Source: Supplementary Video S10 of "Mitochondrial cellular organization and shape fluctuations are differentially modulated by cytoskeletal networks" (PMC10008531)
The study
The authors image living immortalized Xenopus laevis melanocytes, which are large, thin, adherent pigment cells, and selectively perturb microtubules, F-actin or vimentin filaments to ask what each network does to the organization, shape and movement of mitochondria.

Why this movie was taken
It is an example time-lapse for the part of the work on the movement of individual mitochondria. The cells stably express EGFP-XTP, a Xenopus tau-like protein that labels microtubules (green); mitochondria are stained with MitoTracker Deep Red FM (red). The yellow arrow was added by the authors to point out one mitochondrion. No drug or mutant is stated for this movie, so it is probably an untreated cell, but this is not certain. Single panel, confocal microscopy, 50 frames at 0.90 frames/s (about 1.1 s apart, about 54 s in total). Pixel size 0.063 µm; scale bar 5 µm. No clock is printed.

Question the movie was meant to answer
How, if at all, do the position and shape of individual mitochondria, in particular the one at the arrow, change over about a minute, and how does this relate to the nearby microtubules?

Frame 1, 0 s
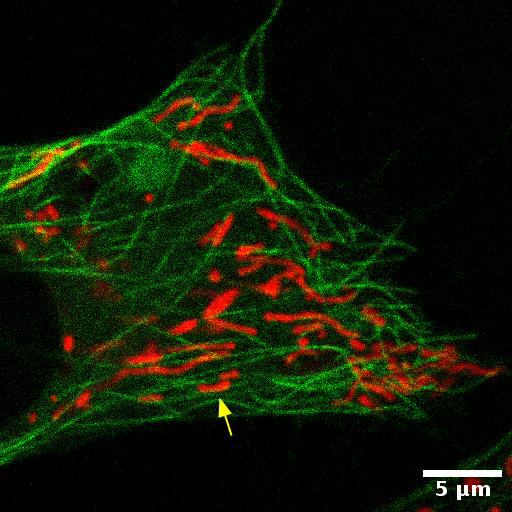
This is a thin, spread part of a *Xenopus* melanocyte, where microtubules serve both as tracks and as mechanical surroundings for mitochondria. In animal cells generally, kinesin and dynein attach to mitochondria through adaptors and pull them toward microtubule plus and minus ends. Opposing motors, anchoring to F-actin or vimentin, and the bending of the microtubules themselves can also hold, drag or deform a mitochondrion. The movie asks which of these shows up in single organelles within a minute, a window suited to transport and bending and long enough to catch an occasional fission or fusion.

EGFP-XTP shows microtubules running in bundles along the cell's concave edges, then splaying into a curved, crossing mesh toward the protruding margin. The mitochondria hold MitoTracker, whose uptake depends on membrane potential, so they were probably energized when stained. They are mostly separate rods and bent threads, many lying along neighbouring microtubules, and they crowd into the tapering tip. Fainter, blurred ones probably lie out of focus.

The arrowed mitochondrion is a short step of two arms, a lower one of about 2 µm and an upper one of about 1.4 µm, among microtubules running roughly parallel to the nearby cell edge. The arms meet at a join that is dimmer than either of them, so this may be one sharply bent organelle, one already narrowed at the bend, or two rods touching end to end; one frame cannot say which, nor whether it is moving.

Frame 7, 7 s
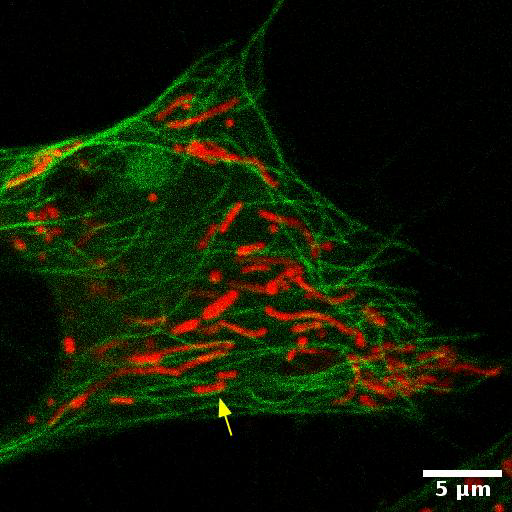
A few mitochondria are now being carried micrometres along the microtubule array while most of their neighbours stay almost in place, so movement is selective rather than a flow of the whole cytoplasm. The clearest case is the short rod in the edge-parallel bundle beside the arrowed mitochondrion. It creeps at first, then runs about 1.8 µm away from the protruding tip, reaching roughly 0.3 µm/s along its own axis, which fits motor transport. Dynein would be the likely motor if microtubule plus ends face the margin, but their polarity is not visible here.

In the central mesh, two overlapping rods slide apart along their shared axis, probably pulled by opposing motors or by shifting filaments.

The arrowed mitochondrion moves only 0.2–0.3 µm, in the same direction as the running rod, and keeps its stepped shape; its upper arm lags slightly, suggesting uneven pull or local restraint. Just interior to it, a long mitochondrion that is almost straight at 4 s folds to an angle of nearly 30° by 7 s while its margin-side end stays put. A local sideways force on its middle, from a motor or a crossing filament, would explain that better than transport of the whole organelle.

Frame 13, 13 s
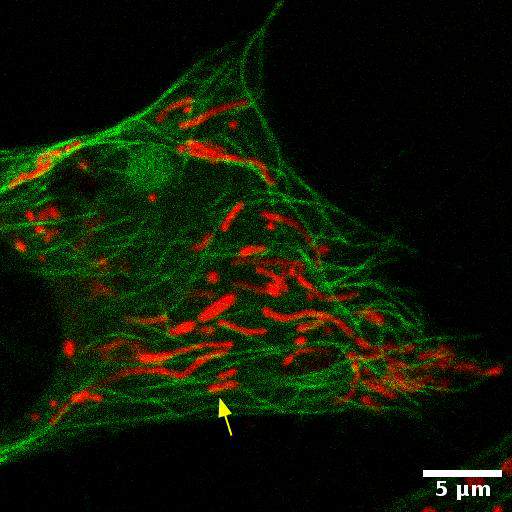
The lower arm of the arrowed mitochondrion reverses, sliding about 0.9 µm back toward the protruding tip while its upper arm stays almost in place. Most of the slide falls between 8 and 11 s, at roughly 0.3–0.4 µm/s, and then stops. Such a directed burst along neighbouring microtubules suggests motors pulling on the lower arm while the upper is tethered or stalled. The step has become two stacked, parallel rods with no visible bridge. It may be a tight fold with its bend out of focus, a division, or two mitochondria that only overlapped from the start.

The running rod continues away from the tip by about 2 µm and meets the long mitochondrion in the edge bundle. Contact alone does not show fusion. Since the two cargoes move oppositely in the same array, either both motor types are active or the microtubules there have mixed polarity. The microtubules around the arrow shift by only about 0.1 µm, so their bending seems a weak explanation for this slide.

The long mitochondrion just interior to the arrow keeps folding, its bend sharpening from nearly 30° to about 40° with its margin-side end still in place. Mitochondria here are therefore deformed as well as transported.

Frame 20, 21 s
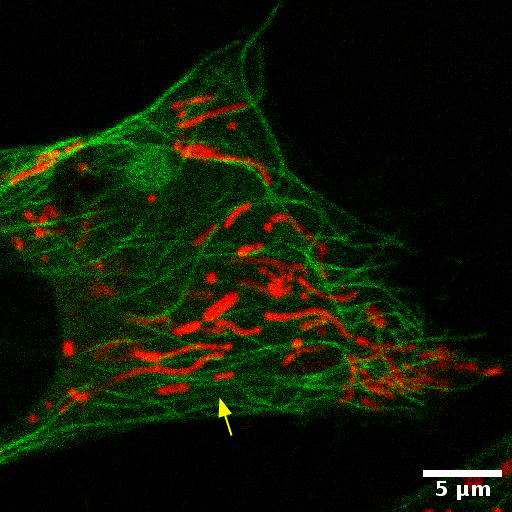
The lower of the two arrowed rods now breaks away and is transported along the edge-parallel microtubules, ending about 3 µm farther from the protruding tip. It starts at about 0.3 µm/s until about 17 s, then runs at roughly 0.5 µm/s, keeping its length of just over 2 µm, while the upper rod shifts only 0.2–0.3 µm. A bare gap of about 1.5 µm now separates them, so the tight fold proposed at 13 s is very unlikely. They are two mitochondria, either freshly divided or overlapping from the start. The join between them was dim throughout and never visibly thinned to a thread, so fission is not established.

The run reverses the rod's earlier slide, so a single mitochondrion travels both ways here. It probably engages opposing motors in turn, or switches between microtubules of opposite polarity. Its neighbour, barely moving in the same bundle, is probably anchored or lacks active motors.

Elsewhere, a curved mitochondrion near the upper corner straightens as it slides about 1 µm toward the outer edge. In the central mesh, an arc-shaped mitochondrion draws its inner end back by about 0.5 µm until it meets a small round mitochondrion that stays in place; the two only look like one hook, and the gap between them was clear at 7–13 s.

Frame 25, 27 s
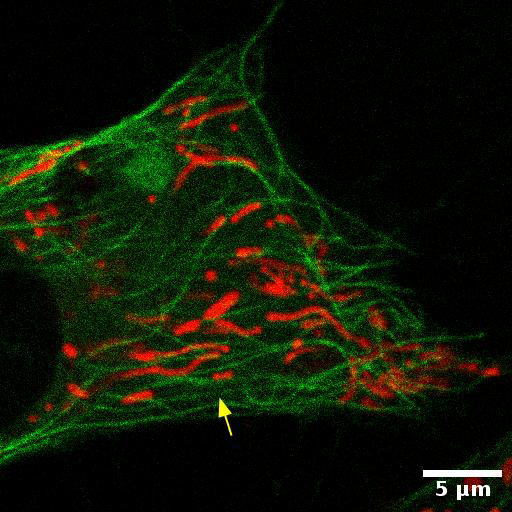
The arrowed pair stays split: the lower rod keeps travelling along the edge-parallel microtubules, another 2.2 µm or so away from the protruding tip at about 0.4 µm/s, while its partner barely shifts. It keeps its length as it follows the bundle, which favours sustained transport by one dominant motor type over bulk flow of the surroundings.

Near the upper corner, the long curved mitochondrion reshapes as it moves. Its margin-side end draws inward by about 1 µm along a microtubule, while a branch of nearly 2 µm emerges from its inner end toward the cell interior. The thick inner segment separates into distinct strands as this happens, so an overlapping neighbour or a folded arm sliding out is at least as likely as new branching, with motors on a diverging track probably doing the pulling.

Along the arched microtubule, the pair of rods that slid apart earlier meets again: the trailing rod catches up with the leader by about 23 s and stalls. The leader then advances about 0.5 µm and a gap reopens, so this contact did not produce lasting fusion. Nearby, the arc-shaped mitochondrion keeps drawing its inner end back and parts from the round one it had touched, which has not moved; that contact also left the two separate.

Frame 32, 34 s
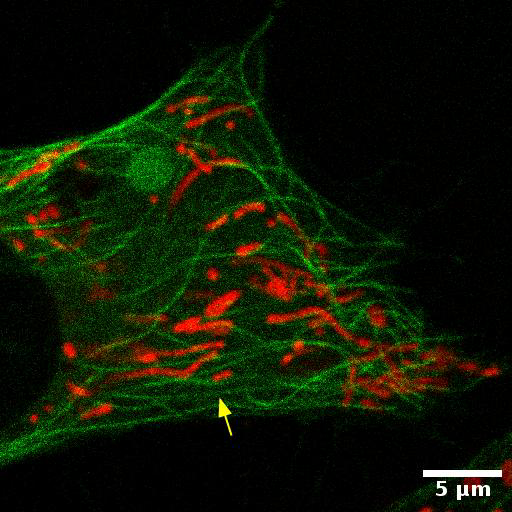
Long-range transport along the edge-parallel microtubules continues: the rod that left the arrowed pair travels another 2.8 µm or so away from the protruding tip at about 0.4 µm/s, tilting as it follows the converging bundle. Its partner only pivots slightly, so similar nearby tracks still carry one mitochondrion and leave another in place, probably reflecting differences in motor engagement or tethering.

A second mitochondrion starts moving in the central mesh. A thin, bent one rests until about 31 s, then its margin-side end draws inward by nearly 2 µm at roughly 0.5 µm/s, and it overlaps the neighbouring rod. Such abrupt onset suggests motors engaging or a tether releasing; overlap does not establish fusion.

In the upper corner, the inner branch lengthens by nearly 1 µm while the margin-side arm shortens by about the same, supporting the idea of mitochondrial material being hauled onto a diverging track. The arc-shaped mitochondrion, now clear of the round one, straightens along a microtubule, while the round one stays where it has been from the start, so it is a stationary neighbour and not a fragment.

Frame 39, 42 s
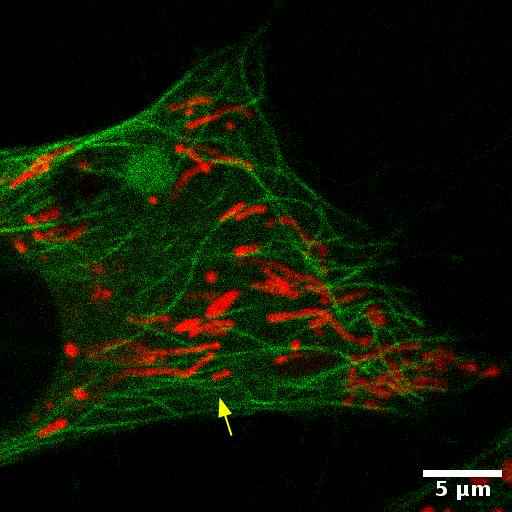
The rod that left the arrowed pair is still being hauled along the edge bundle, covering about 3 µm more away from the protruding tip at roughly 0.4 µm/s without an obvious pause. It has now kept one direction for about 25 s, and its length has stayed near 2.2 µm, which favours sustained pulling by one dominant motor type. Its partner stays at the arrow, consistent with tethering or inactive motors.

Along the arched microtubule, the trailing rod again closes on the leader, creeping until about 38 s and then sliding quickly, about 1 µm in all. It now lies partly alongside the leader rather than stopping end to end, so it probably uses a neighbouring track or bypasses the leader; their outlines remain distinct, with no sign of fusion.

Near the upper corner, the branched mitochondrion reverses. Its margin-side arm straightens and extends outward by about 0.4 µm, while the inner branch shortens by a similar amount. This weakens the idea of steady inward hauling and suggests a tug-of-war between opposing forces, though the faint inner end could also be leaving focus.

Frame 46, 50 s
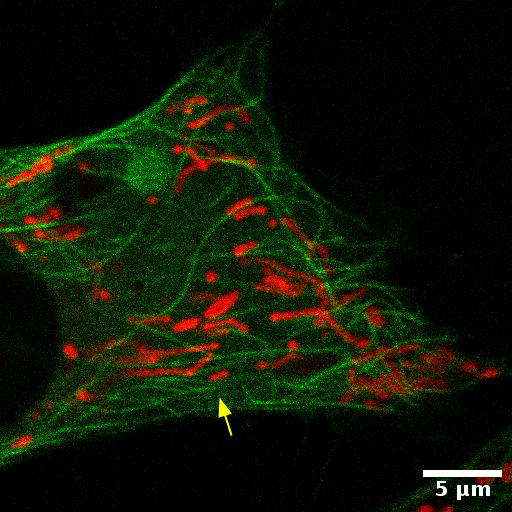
Transport along the edge bundle continues but slows, and its cargo now shortens: the rod that left the arrowed pair covers about 2 µm more, still away from the protruding tip, at 0.2–0.3 µm/s, while its length falls from about 2.2 to 1.5 µm. Its rear end closes up on its front, and it neither thins nor dims much, so it is probably being compressed as the front meets drag or opposing pull in the crowded, converging bundle. In these cells, rod-shaped mitochondria moving toward microtubule minus ends commonly shorten because the rear outruns the front (PMC6013701), which makes dynein the likelier motor here; tilting out of the focal plane could add to the effect. Its former partner remains by the arrow, strengthening the case for tethering or inactive motors.

In the central mesh, the thin, bent mitochondrion that was drawn inward around 31 s reverses. From 44 s its margin-side end extends by about 1 µm, and a gap later opens between it and the neighbouring rod, so that overlap did not become stable fusion. Near the tip-side mesh, a small round mitochondrion shifts just over 1 µm inward, leaving the end of a thin rod. It may have pinched off or merely lain against it.

Along the arched microtubule, the trailing rod slides a little farther beside the leader, now lying parallel to it, supporting bypass on a neighbouring path.

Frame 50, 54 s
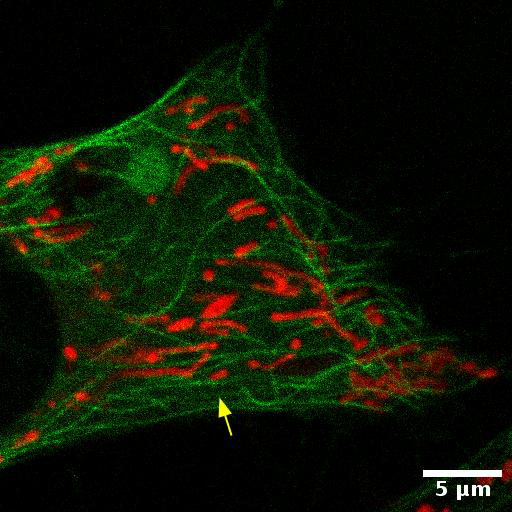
The long transport run ends and its cargo recoils: the rod that left the arrowed pair advances only about 0.2 µm more, then from 52 s lengthens again from about 1.4 to nearly 2 µm as its rear end moves back toward the tip, taking its centre back by about 0.6 µm. Its motors have probably detached or met opposing pull, so the shortened body relaxes or is stretched. In earlier work on these cells, such shortening always ended with a pause or a reversal (PMC6013701), as here. Its former partner still sits near the arrow.

In the central mesh, a different mitochondrion, a long thin one arching over the dense cluster, extends its inner end about 1.6 µm away from the margin between 50 and 53 s, at roughly 0.5 µm/s, then stalls while its margin-side part stays near the microtubule bundle. This suggests motors pulling a leading tip from a held body, though part of the thread may have come into focus.

The small round mitochondrion creeps another 0.6 µm inward, and the thin rod's end follows similarly. They probably share a track or an unresolved thin bridge, which weakens the case for a completed pinch-off.

Over the minute, then, mitochondria switch individually between running, reversing and holding, while the surrounding microtubule array keeps its overall layout.

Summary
In this spread part of a melanocyte, microtubules serve as tracks along which mitochondria are moved one at a time, while other attachments probably hold most of them in place. From 0 to 13 s the arrowed object goes from a step of two arms to two stacked rods, and the lower one slides about 0.9 µm toward the protruding tip. From about 16 to 50 s that rod reverses and travels roughly 12 µm along the edge-parallel bundle, away from the tip, mostly at about 0.4 µm/s. It slows after 42 s, shortens by about a third, and by 54 s has stopped and partly re-extended, while its partner stays near the arrow.

Other mitochondria make shorter moves. The one in the upper corner branches and partly reverses (27–42 s), a thin, bent one in the central mesh retracts and re-extends (31–50 s), a different long thread there extends its inner end (50–53 s), and a rod on the arched microtubule slides beside its leader (38–54 s). Kinesin and dynein are the likely motors, but neither is labelled. The microtubule array keeps its overall layout, though individual filaments shift; the arched one bows sideways by about 0.7 µm.

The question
The movie answers this partly. Mitochondrial movement is clear: the 13, 27, 42 and 54 s frames show one rod leaving the arrow and following the edge bundle while its partner hardly moves. Between 7 s steps nearby microtubules shift by only about 0.1 µm, so motor transport explains the rod's path better than bulk flow or filament bending. Shape also changes within the minute. The travelling rod keeps its length for most of its run and shortens only near its end. A long mitochondrion beside the arrow, almost straight at 4 s, folds to about 40° by 13 s and remains bent, and others straighten or appear to branch (13 and 27 s).

The 0–13 s frames do not settle whether the arrowed pair divided or only overlapped: the join was dim from the start, but no thinning to a thread was resolved. Without motor labels, polarity markers or microtubule disruption, the movie shows association with microtubules, not which forces cause each change.

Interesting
1. Two adjacent rods in one bundle behave oppositely, and one of them reverses. The stationary rod may be tethered, perhaps by vimentin or F-actin, or may lack active motors. The difference is certain; its cause is a guess. Imaging vimentin together with plus-end comets, then removing vimentin or inhibiting dynein, would test it.

2. The travelling rod shortens from about 2.2 to 1.5 µm as it slows (42–50 s), then re-extends when it stops (52–54 s). In these cells, minus-end-directed mitochondria commonly shorten and plus-end-directed ones mostly do not (PMC6013701), so this hints at dynein. The shortening is clear; the motor is a guess, and tilt out of focus could contribute. Plus-end comets with fast z-stacks would test it.

3. On the arched microtubule, two rods overlap at 0 s, slide apart by 13 s, touch again at about 23 s, part by 27 s, and end side by side without visible fusion (42 and 54 s). They may use separate tracks, or fusion may need longer or better-aligned contact. I am fairly sure of the bypass and unsure why they stay separate. Photoactivating a matrix marker in one rod would reveal any exchange of contents.

4. The EGFP-XTP-labelled thread leaving the upper corner fades steadily, to about a quarter of its initial signal by 50 s, far more than the rest of the array. Its microtubules may be shortening or the thread retracting, but a focus change is equally plausible, so confidence is low. Z-stacks with a membrane marker and an end-binding protein would distinguish these.

